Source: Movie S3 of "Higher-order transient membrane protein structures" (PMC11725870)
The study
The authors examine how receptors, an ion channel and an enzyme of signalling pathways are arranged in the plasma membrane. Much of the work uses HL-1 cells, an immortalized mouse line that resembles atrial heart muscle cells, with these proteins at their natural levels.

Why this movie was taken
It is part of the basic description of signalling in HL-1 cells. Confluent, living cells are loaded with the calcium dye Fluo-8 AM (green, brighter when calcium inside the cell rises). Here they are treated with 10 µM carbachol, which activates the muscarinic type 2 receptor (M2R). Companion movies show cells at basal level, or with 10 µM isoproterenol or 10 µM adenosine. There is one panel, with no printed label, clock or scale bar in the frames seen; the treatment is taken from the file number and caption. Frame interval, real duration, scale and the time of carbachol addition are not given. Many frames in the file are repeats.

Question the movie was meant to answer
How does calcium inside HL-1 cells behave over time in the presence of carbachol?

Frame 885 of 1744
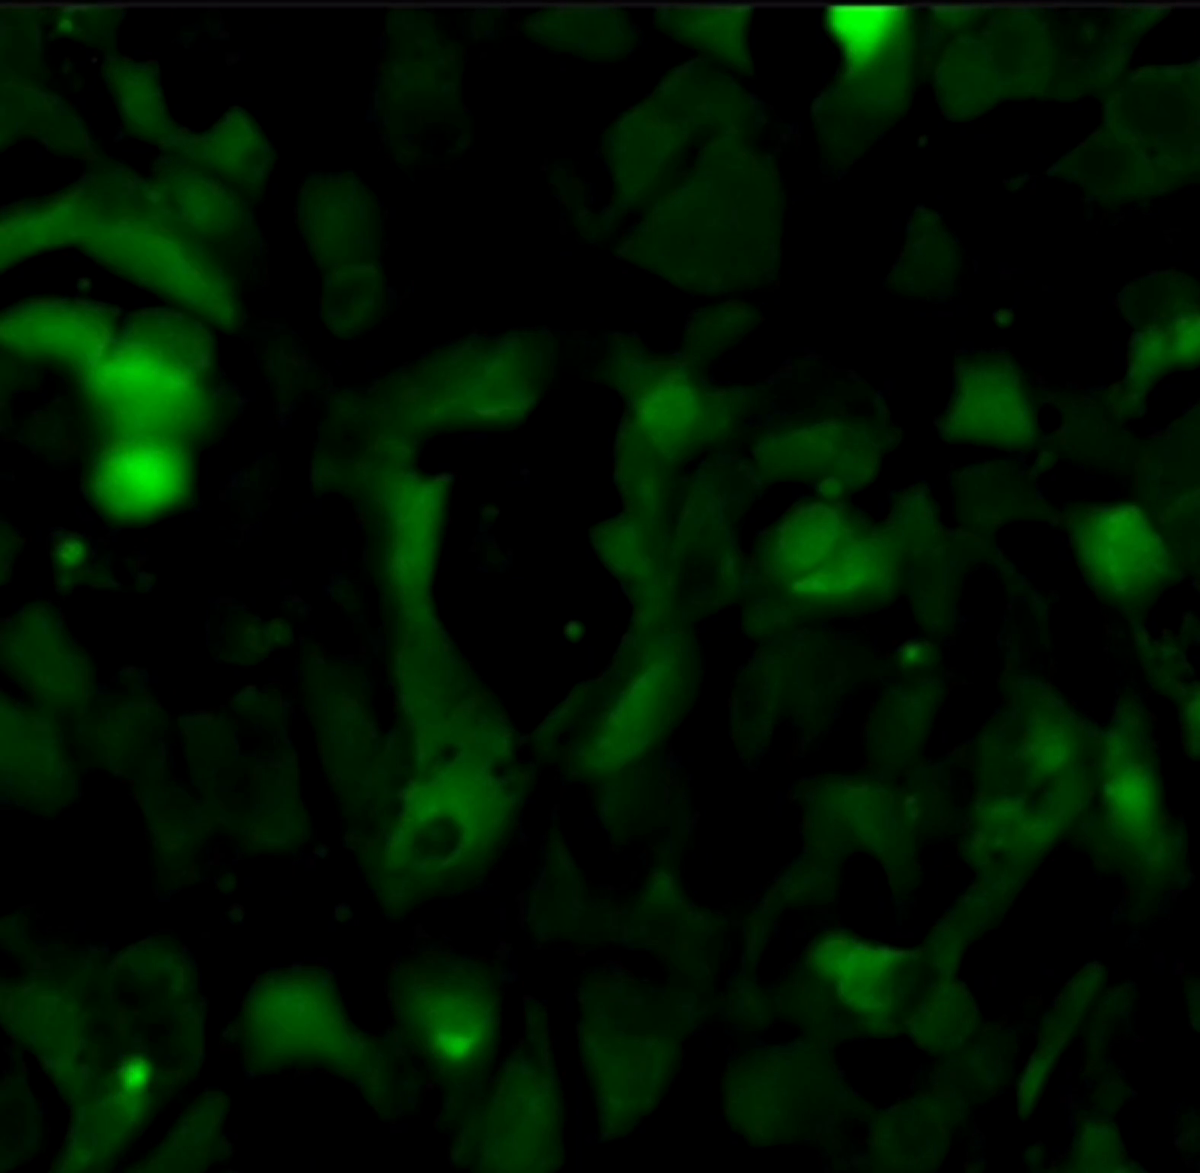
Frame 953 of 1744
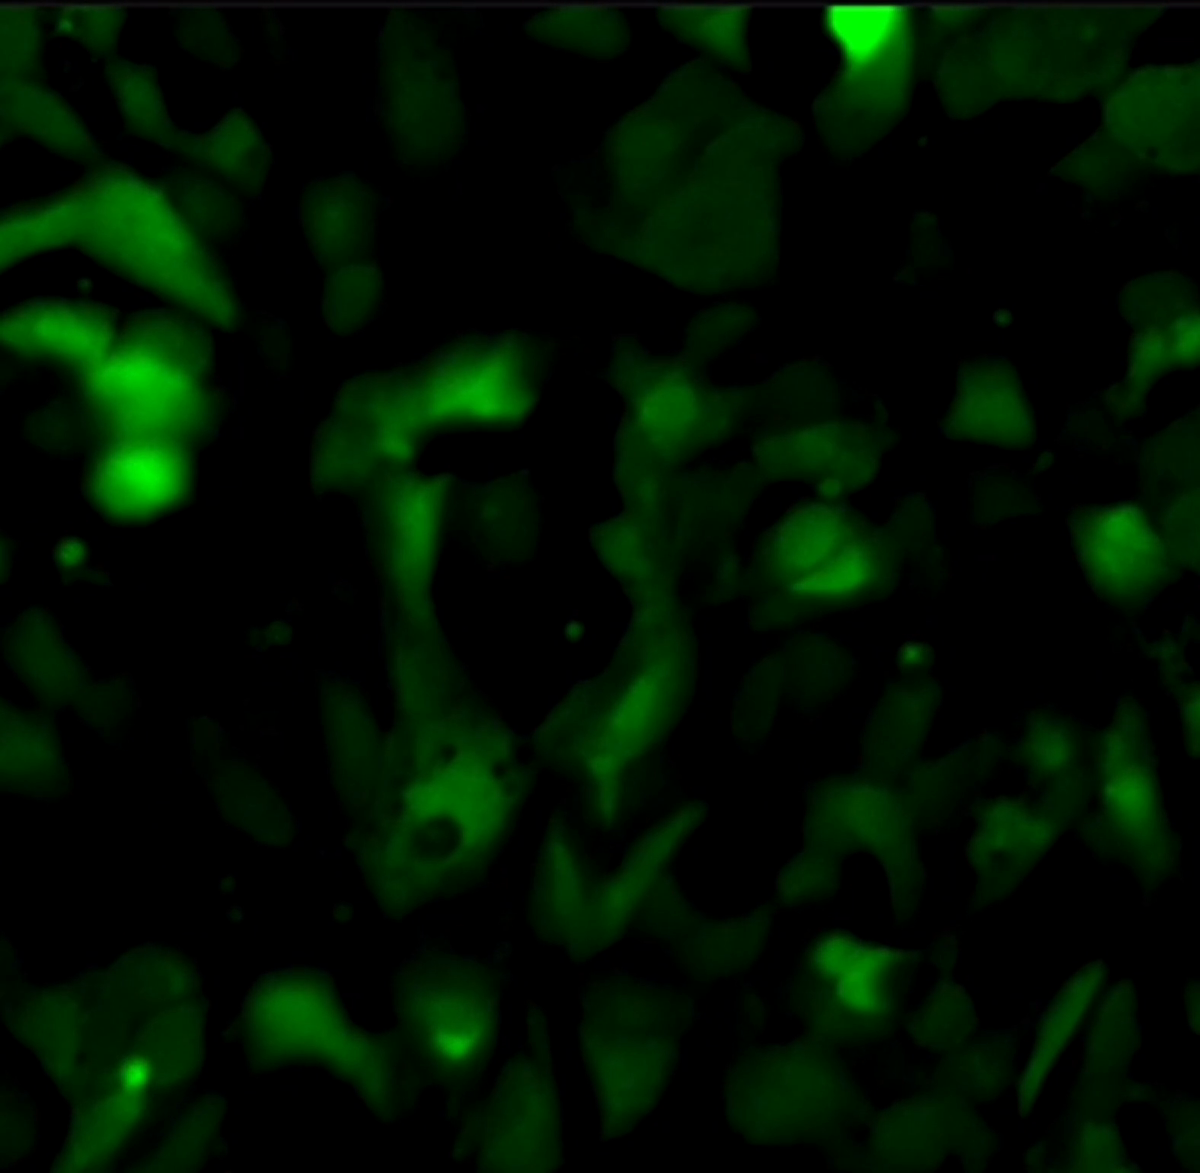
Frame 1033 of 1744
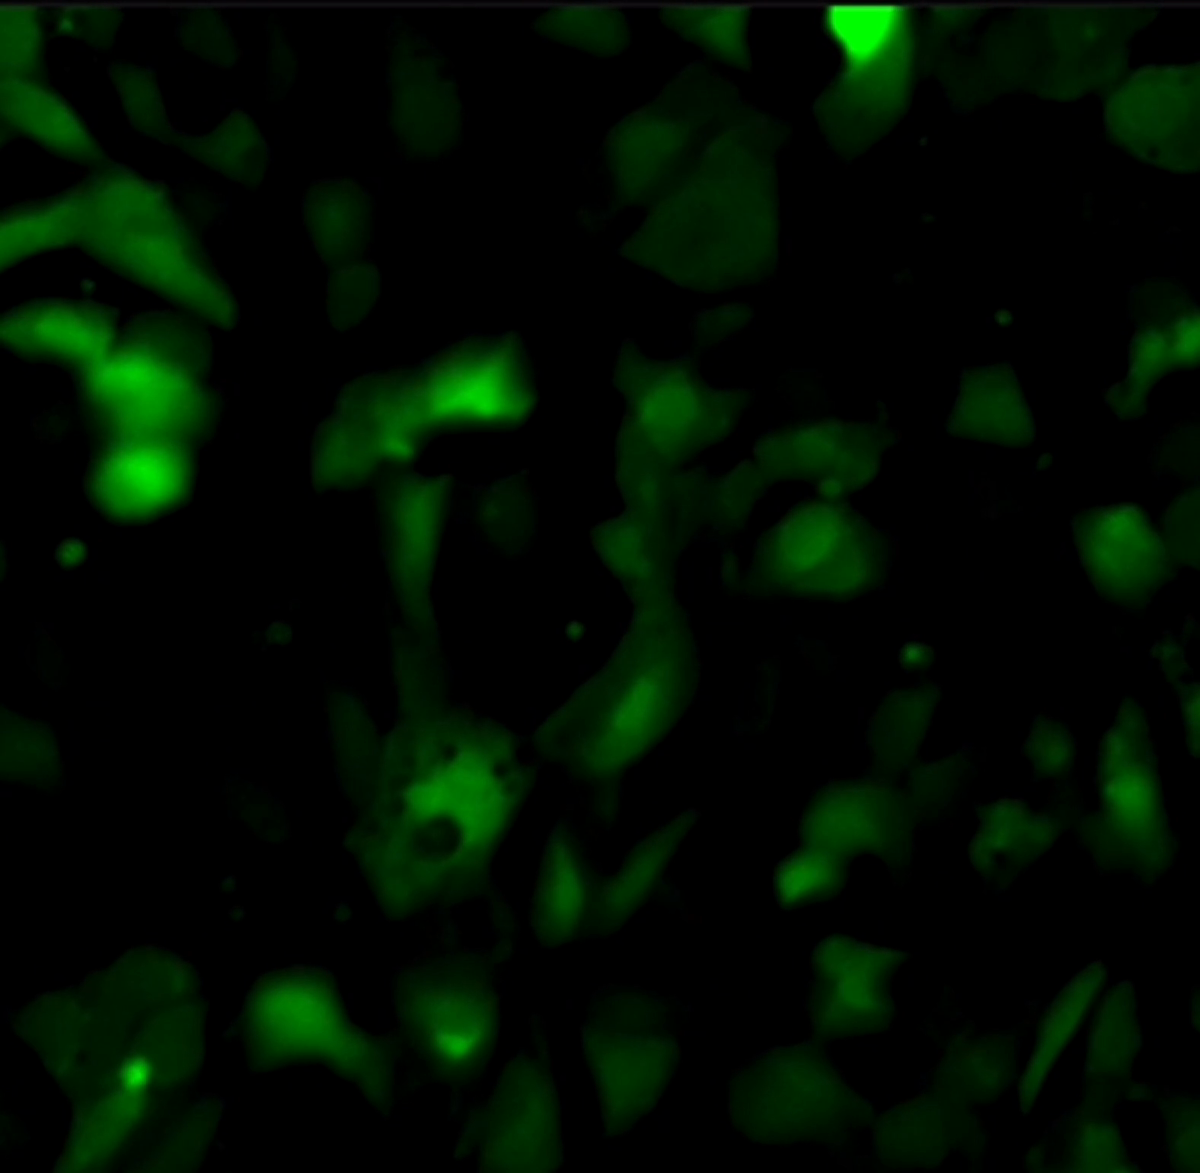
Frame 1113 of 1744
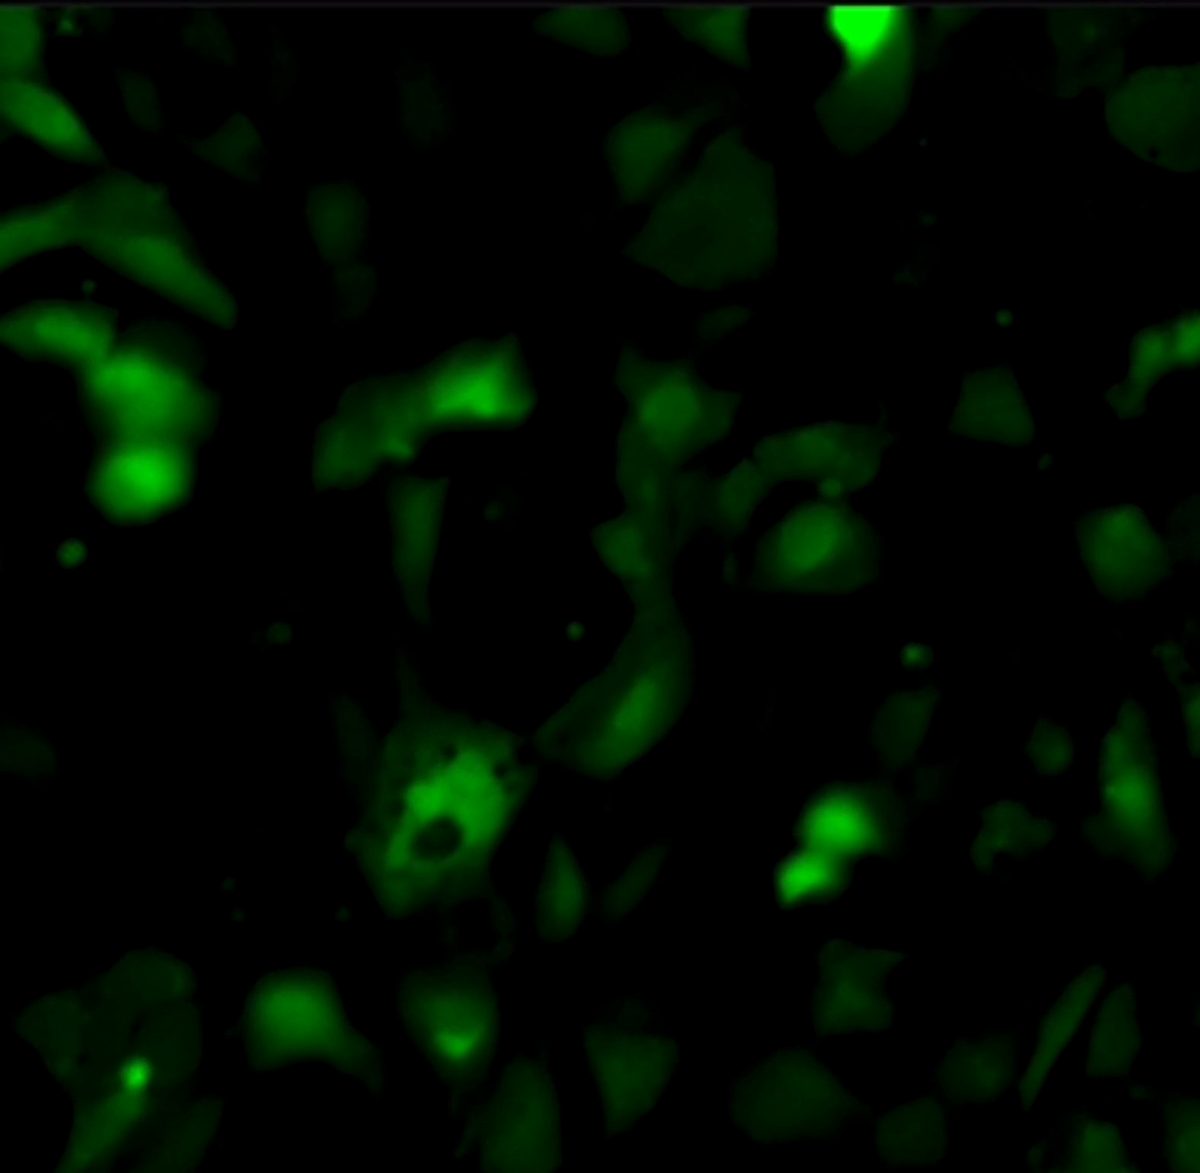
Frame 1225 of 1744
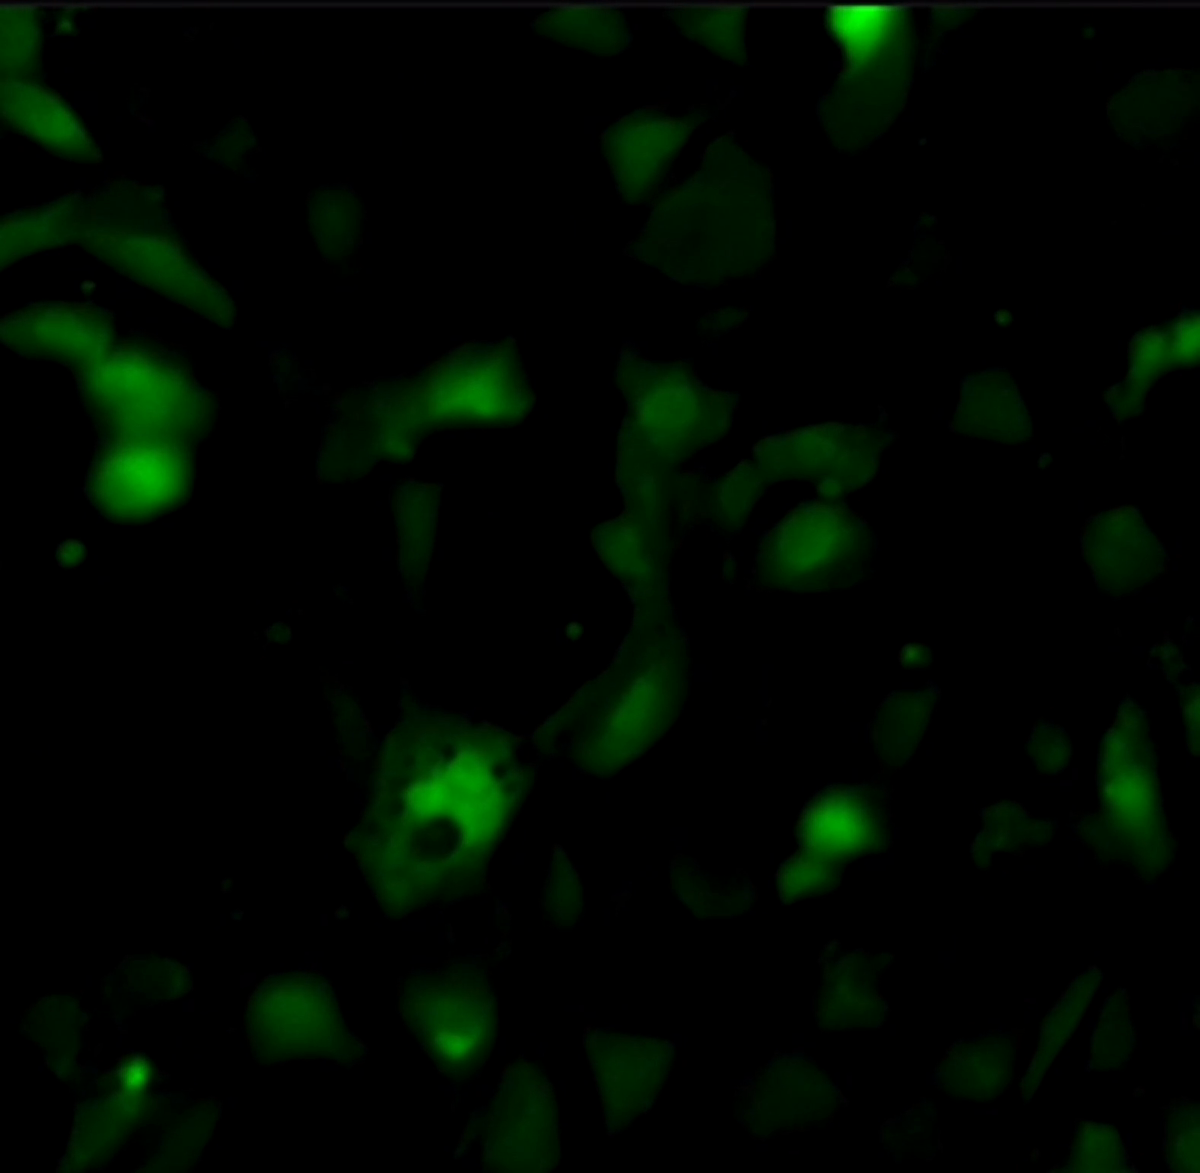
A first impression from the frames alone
Rise interval and recovery both stretch about fourfold, but the front does not slow. From the notes: the interval is about 507 frames against 120 untreated, and half-recovery about 140 against 35, so both scale about fourfold. Equal scaling is what a different frame spacing or padding with repeated frames would give, which threatens the drug reading. Yet the front crosses in about 10-12 frames here, against about 20 for the untreated rise to complete, which does not scale the same way. If the time base does match, carbachol slows both the trigger and calcium removal while conduction is spared. Established: less cAMP lowers phospholamban phosphorylation and slows SERCA, so slow clearance would be a separate M2R effect from GIRK. This rests on two rises in one field.

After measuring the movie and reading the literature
Slow recovery with carbachol is uneven across cells
In the one carbachol movie the two shared calcium rises come about four times less often and fade two to four times more slowly on average than in the untreated movie, because about a third to a half of the responding area keeps rising after the wave has passed and the rest fades about one and a half to two times more slowly.

What cannot be decided comes first. There is one carbachol field with two shared rises, no before/after recording of the same cells and no stated frame interval. A drug cause, and any mechanism, is untested.

What is seen: a fast wave sweeps a mostly quiet layer near frames 877 and 1381. The one interval, about 504 frames, is four times the untreated one. Median half-recovery is 106 and 81 frames against 33-40 in five untreated rises; mean traces stretch this to about fourfold for the first rise only. The front is not slower in either rise, but its crossing lasts two or three fresh images, so the speed is only a rough bound.

Is the time base different? Repeated frames are not the cause: each movie shows a fresh image about every four frames. A finer acquisition interval is less easily dismissed. Equal fading of steady objects in the two movies looked reassuring, but the isoproterenol and adenosine movies fade at quite different rates per frame, so fading is a poor clock. The better evidence is that the wave's arrival is not stretched and that the recovery changes shape, not only length.

That change of shape is the main correction. At the same 100-frame horizon, 46% of 1376 and 34% of 1115 responding blocks peak more than 12 frames after the wave, against 3-6% in five untreated rises and 0-1% in three isoproterenol rises. This holds at four cut-offs and within every brightness class. The late blocks form 24 connected areas in each rise and tend to recur, though only moderately (52% against 18%). Remaining blocks are slower too, about 1.3-2.2-fold when matched for brightness or selection. A uniform fourfold slowing is therefore wrong, but so is the idea that prompt areas are normal.

Some of the remaining gap is geometry. Frequent beats interrupt recovery; one fixed decay constant predicts about 21, 47 and 121-136 frames for the three conditions. Equal-window decline still differs, so geometry is not all.

Slower calcium pumping through less cAMP is a reasonable inference for the general part: in pacemaker cells carbachol and adenosine lengthen calcium decay with interval. It does not by itself explain areas that keep rising. Cell health or sustained entry remain open, and the adenosine movie has no shared wave to test them.

The paper reports slower oscillation only; its plotted carbachol bumps do not look slow to recover. What is left as new is small: uneven, late-peaking areas behind an unslowed wave, in one field. Paired recordings with a known frame interval would settle it.

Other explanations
1. Different real frame spacing (about 12%). For: no clock; interval and recovery scale alike. The fading clock is WEAK: steady objects fade 0.0006-0.0009 per frame in S3 and 0.0007 in S1, but only 0.0002-0.0004 in S2 and 0.0001 in S4 with similar image cadence, so equal fading does not prove equal spacing. Against: equal cadence excludes padding only; the unstretched front and the many late-peaking areas, which a uniform time stretch would not create, are the better evidence.
2. Measurement geometry (about 45% that it is a major contributor; not exclusive). One fixed exponential (tau 200-240) gives half times of 21, 46-47 and 121-136 frames for 45-, 105- and 480-frame decays. Against it as sole cause: equal-window decline is 0.0013-0.0019 per frame in S3, against 0.0041-0.0046 in S1.
3. A different, less healthy or unevenly loaded field (about 30% as main cause of the late areas). Brightness matching argues against simple dye brightness; health is untestable here.
4. Long rest before a beat (about 20% as contributor). Mixed: S1 after its long pause 42-48 against 33-42; S2 after its pause 34-38 against about 20, fractional decline little changed.
5. A uniform fourfold slowing of calcium removal (about 5%): contradicted by the late/prompt spread in 2 of 2 rises.
6. Selection: choosing prompt blocks favours fast ones. With matched selection prompt slowing rises from about 1.5 to 1.7-2.1-fold.

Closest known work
Nearest: PMC8456031 (opened). Single rabbit sinoatrial cells; table, in apparent order isoproterenol/control/carbachol: 90% calcium decay 161/175/290 ms, with firing interval 391 (control) and 873 ms (carbachol); decay correlates with interval (r 0.70). Same: carbachol goes with longer interval and about 1.7-fold longer recovery. Differs: single cells, no layer, no front, no late-peaking cells reported in the passages read.
PMC9730041 (opened): adenosine, same cell type; interval 155%, 90% decay 187% and time to peak 205% of baseline; authors invoke phospholamban and SERCA.
PMC5037226 (opened): model and experiment; phospholamban-SERCA matters for carbachol's effect on rate.
PMC12894120 (opened): carbachol lowers force and rate in mouse atria; no decay result in passages read.
PMC2789936 (muscarinic effects on the calcium transient): not available, and possibly closer than any of these.
Left as new: only the uneven, partly recurring late-peaking areas behind an unslowed front in an HL-1 layer, from 1 field.

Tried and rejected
Padding as cause: cadence equal. Fading as a clock: first looked supportive, then rejected as decisive because S2 and S4 fade at 2-7 times lower rates per frame. Free-baseline exponential fits: unstable on truncated beats. Upstroke time as a clock: about one fresh image long, so uninformative. Fig. 1B matched to S3: best block r 0.86 out of 320 blocks and 5 scales, whole-field r negative, taken as chance. S4 as a Gi repeat: no shared front. Unclipped prompt blocks in rise 1 decline at 0.0043 per frame, equal to S1 (0.0044-0.0048), but rise 2 gives 0.0029, so 'prompt cells are normal' was rejected.

